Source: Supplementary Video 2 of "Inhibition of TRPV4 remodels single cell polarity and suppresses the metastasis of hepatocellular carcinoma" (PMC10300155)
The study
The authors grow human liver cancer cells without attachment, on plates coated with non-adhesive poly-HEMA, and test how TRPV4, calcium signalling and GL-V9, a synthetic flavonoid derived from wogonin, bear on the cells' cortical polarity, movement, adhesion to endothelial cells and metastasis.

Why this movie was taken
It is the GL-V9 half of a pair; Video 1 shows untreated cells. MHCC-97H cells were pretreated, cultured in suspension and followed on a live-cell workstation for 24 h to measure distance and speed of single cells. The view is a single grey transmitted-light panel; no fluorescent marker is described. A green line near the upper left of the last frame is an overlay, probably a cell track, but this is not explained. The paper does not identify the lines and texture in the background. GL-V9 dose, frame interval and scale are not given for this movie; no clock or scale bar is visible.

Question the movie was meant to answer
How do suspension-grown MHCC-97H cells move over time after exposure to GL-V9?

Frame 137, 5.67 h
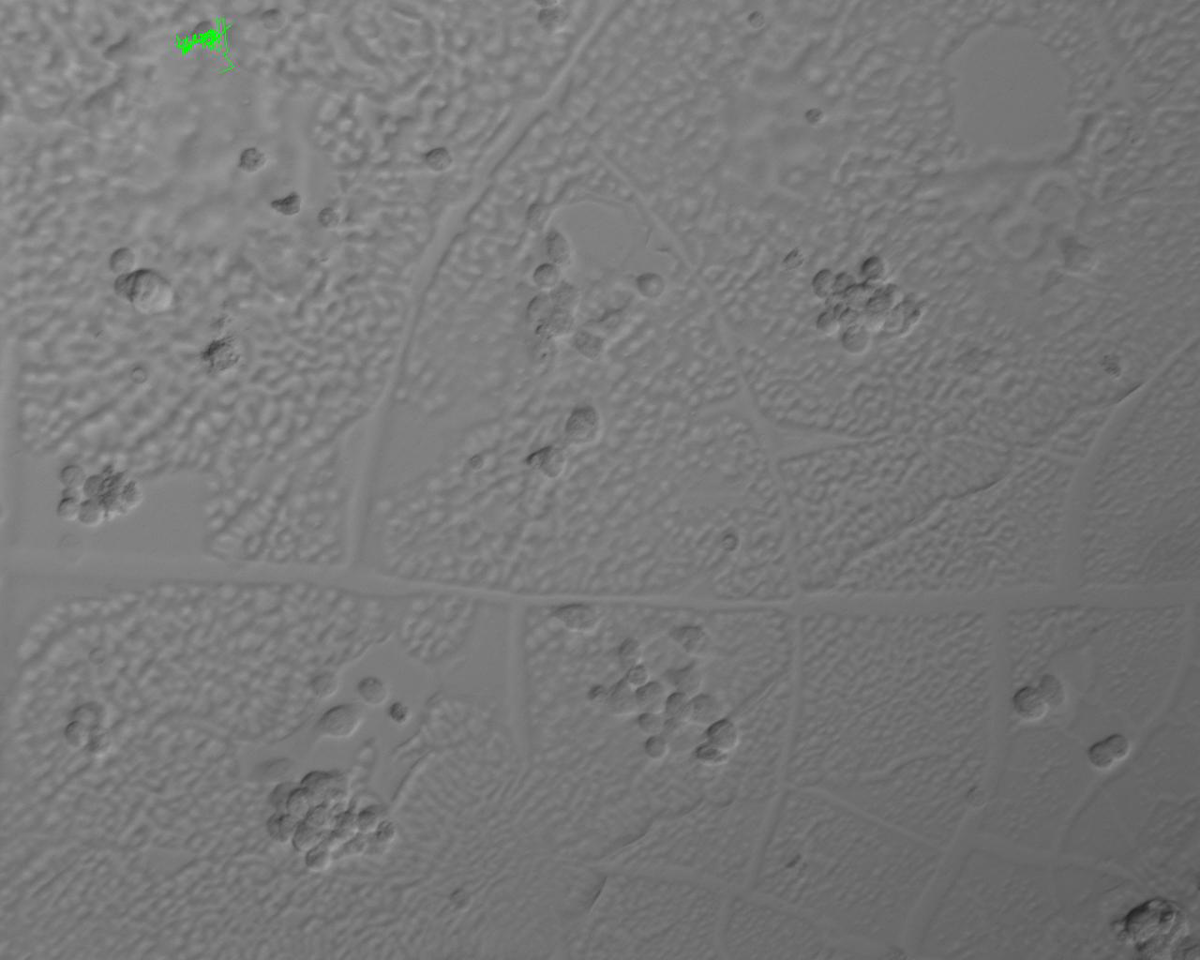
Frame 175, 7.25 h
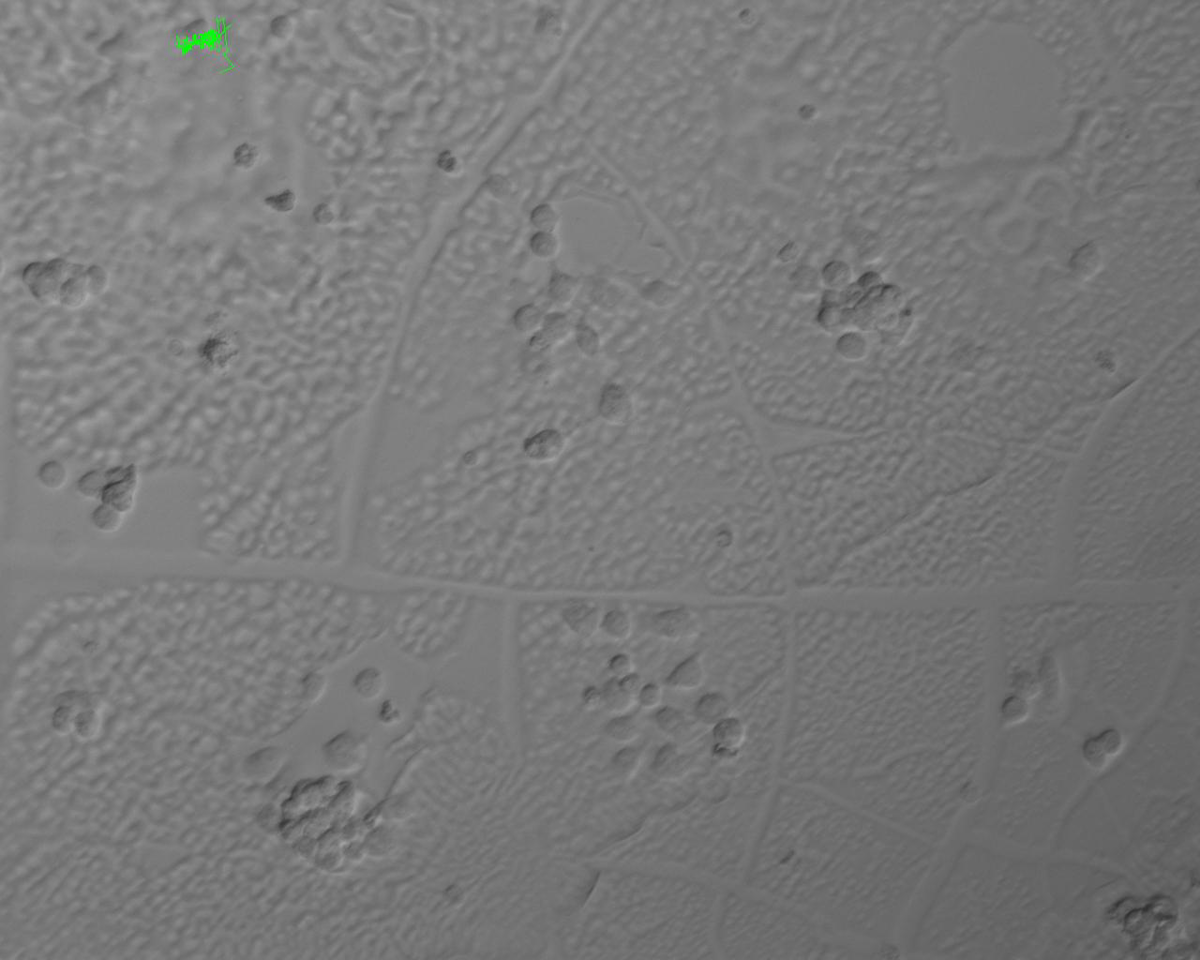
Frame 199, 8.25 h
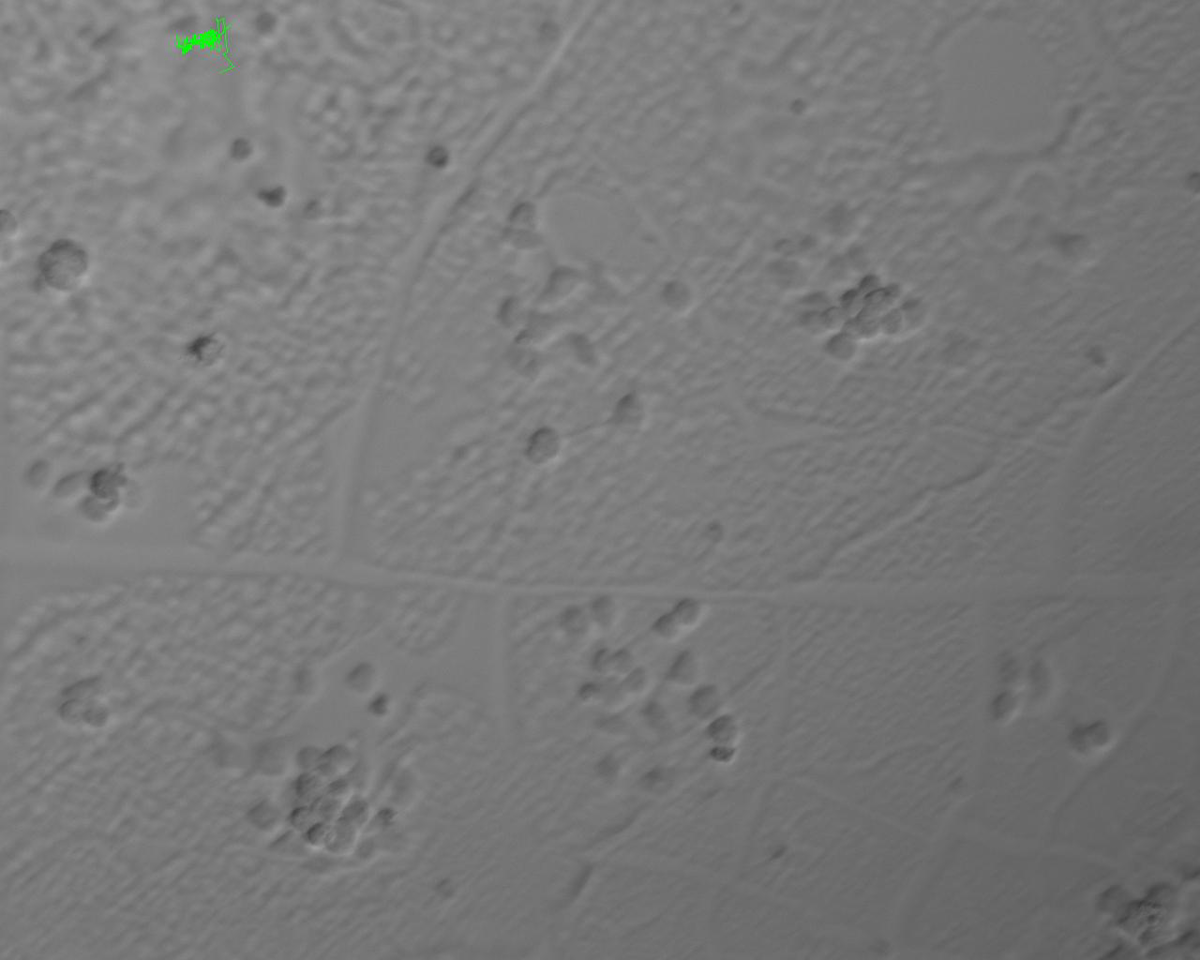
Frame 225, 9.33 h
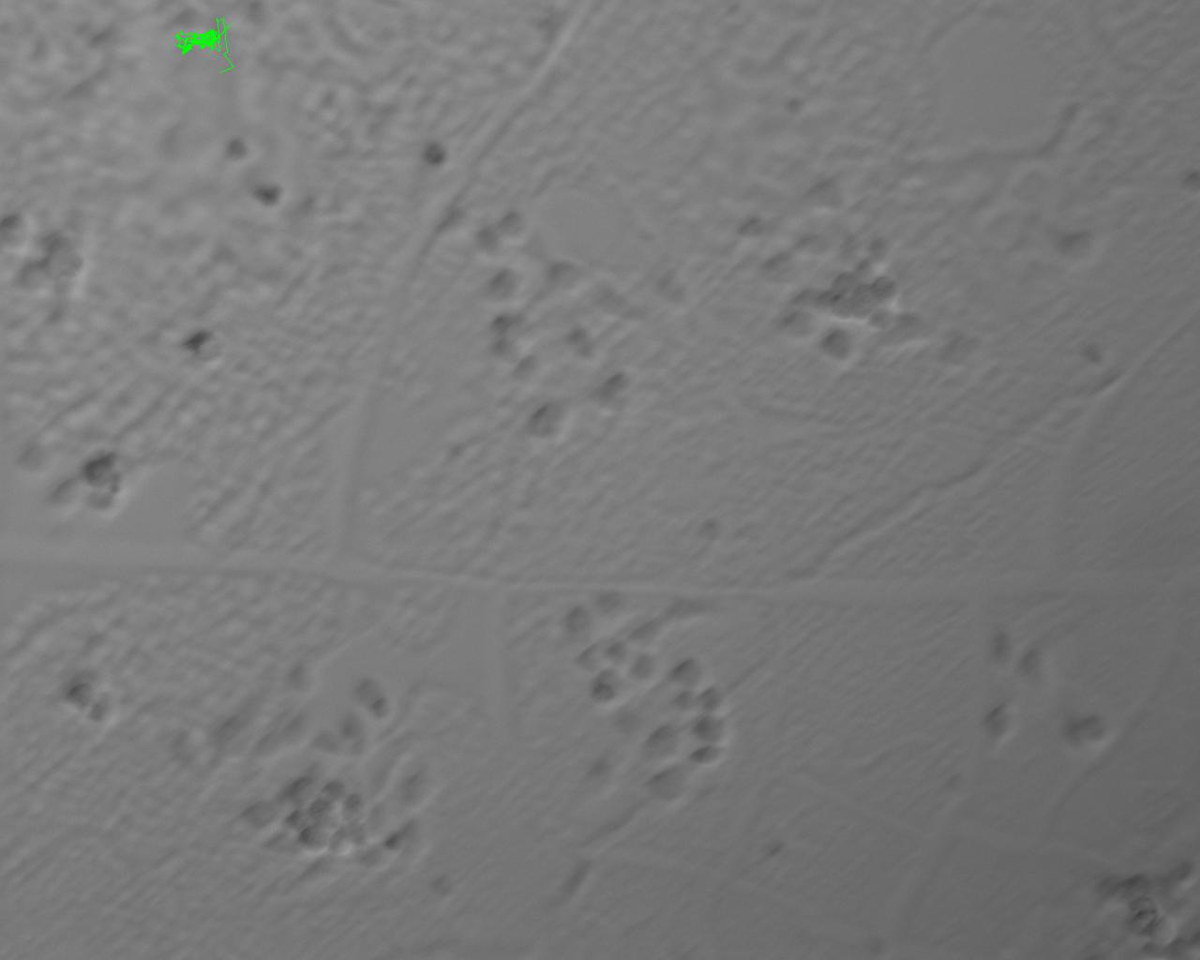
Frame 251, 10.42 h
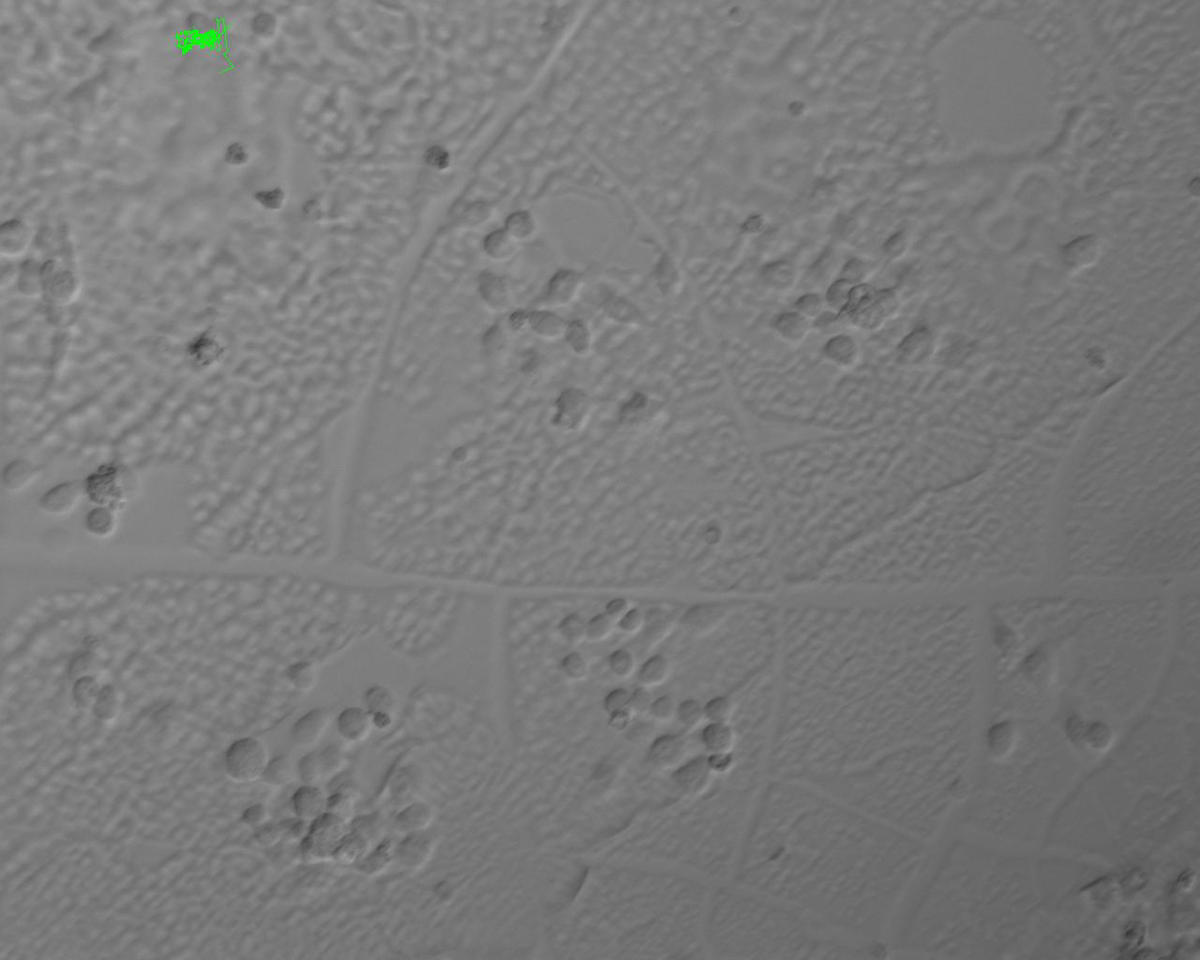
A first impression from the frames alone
Unusually large spheres turn into several lobes at once, with different outcomes. Seen across the notes and sheets: ordinary spheres become equal pairs, but four large ones become multilobed within minutes. In the left trio, smooth spheres surround a granular body by 5.46 h. The lower-right case leaves three low, angular bodies. Established: polyploid tumour cells can divide in a multipolar way, with both living and dead progeny. Inference: size may predict this outcome, and one event may yield survivors plus a corpse. Apoptotic blebbing or a hidden stack of cells coming apart remains possible, especially in the trio.

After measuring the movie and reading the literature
A few outsized cancer cells split several ways
In two movies of floating liver cancer cells, three unusually large round cells (two drug-treated, one untreated) clearly split into three or more pieces and two further treated cells may have, which looks like the known error of multipolar cell division, although no chromosome marker was used to prove it.

Most cells measured here round up and divide into two (eight chosen examples). A few larger spheres behave differently. Three tests that would settle why, a DNA or spindle marker, a caspase sensor and a complete blinded count, cannot be run on these movies.

Of four named events in the treated movie, two are secure. At lower right a flat cell is round by frame 498 and is cut into three at 505-506. Three bodies flatten and remain as three spread outlines after refocus at 544. This resembles a tripolar mitosis, though the round phase of about 7-10 frames is short.

In the left trio the largest sphere became about four lobes in one frame at 124, blebbed violently, partly smoothed, then gave vesicles and a dark clump. The smooth spheres beside it are best traced to two cells already attached and to a second sphere that divided separately 2-3 frames later. One event making survivors plus a corpse was therefore shown in 0 of 4 cases. The second sphere may have made three bodies, two of which became one outline; a bleb would look alike.

The two lower-left events lie over neighbours and their lobe number is insecure.

The four multilobed mothers measured 34.3-40.4 px and eight bipolar ones 25.4-32.7 px (p=0.004, hand-picked). Several results weaken this: one lower-left sphere measured 28.6 px a few frames earlier, a second method put two bipolar mothers at 36 px, the possibly three-way second sphere is 32 px, and two large spheres did not divide. Only the two secure cases stand clear of the bipolar range. Size as a predictor is untested.

In the one other movie, untreated, one 47.7 px sphere became multilobed from frame 93, while its small neighbour elongated and split at 101-103. GL-V9 is therefore not required; an effect on rate cannot be judged.

The source paper uses the movies for distance and speed (Fig. 5G). I opened Figs 4 and 5, the Supplementary Methods and the supplementary legends, but not the supplementary image panels or other figures. Its 5 min interval conflicts with 577 frames in 24 h.

The nearest opened paper, PMC6721694, shows polyploid cancer cells dividing multipolarly with and without stress; PMC13325660 and PMC3071733 cover survival, death and re-merging. What is new is only the setting: a suspended MHCC-97H line.

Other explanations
Apoptotic blebbing: for R, granularity at 128-135 and the later clump fit; against, smooth cell-sized lobes come first at 124 and the texture partly re-smooths. About 0.25 for R, 0.05 for lower-right. Untested without a caspase sensor.

Hidden stack separating: cells overlap at 80-94 in the trio, but R is one sphere at frame 1 and 96-123. About 0.05 R, 0.05 lower-right, 0.3 lower-left.

Bipolar division plus polar blebs: about 0.4 for L (the 17 px body disappears by 143-147), 0.2 for the lower-left events.

Cell-in-cell release: no inner outlines seen; about 0.05.

Focus or compression artefact: lobes persist over many frames while neighbours are unchanged; rejected for R and the control giant; for lower-right, three bodies remain after refocus at 544.

Drug effect: not required (1 untreated event); a drug effect on rate is untested.

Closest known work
Nearest opened: PMC6721694 (passages): heated and control cancer cells; polyploid cells, including from spontaneous fusion, often divide multipolarly, some die; cites spontaneous rates from below 0.5% to 9.5% by line. Same: multipolar division, also without treatment. Differs: other lines, ploidy origin followed directly.
PMC13325660 (opened, a check, passages): spontaneous tripolar mitosis in MCF10A at about 1-2%, 99.4% survival, with cytokinesis failure. Same: viable tripolar division without drug. Differs: DNA-marked, different line.
PMC3071733 (opened, a check, passages): asbestos-treated lung cells; arrest, death, three daughters, or daughters merging. Same range of outcomes. Differs: inducer, tubulin marker.
PMC3741384 (abstract only): suspended cells become multilobular after uncompleted cytokinesis; differs because lobes here arise at once from a sphere.
PMC12128980 (abstract only): apoptosis in multipolar progeny after CDK2 inhibition.
PMC3382600 (abstract only): multi-daughter division under confinement.
Left as new: only the setting, MHCC-97H cells on an anti-adherent dish; no paper on that surfaced.

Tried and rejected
Shaded-sphere template fit: kept the order for R (42) and lower-right (46) but gave 28-36 for bipolar mothers, and failed on lower-left, B and the control giant; replaced by arc fits. Size claims rest on that choice. Candidate division E was mislocated and dropped. B was first measured after its division and re-measured at 421-423 as 27.5-28.9 px. The lower-left sphere of 34.3 px had measured 28.6 px at 387. Large undivided spheres were found. Control fate after about frame 190 is out of focus; a dark blebbed giant at 289 lies near the site, unlinked. The first report's size threshold and the survivors-plus-corpse claim are withdrawn or narrowed.

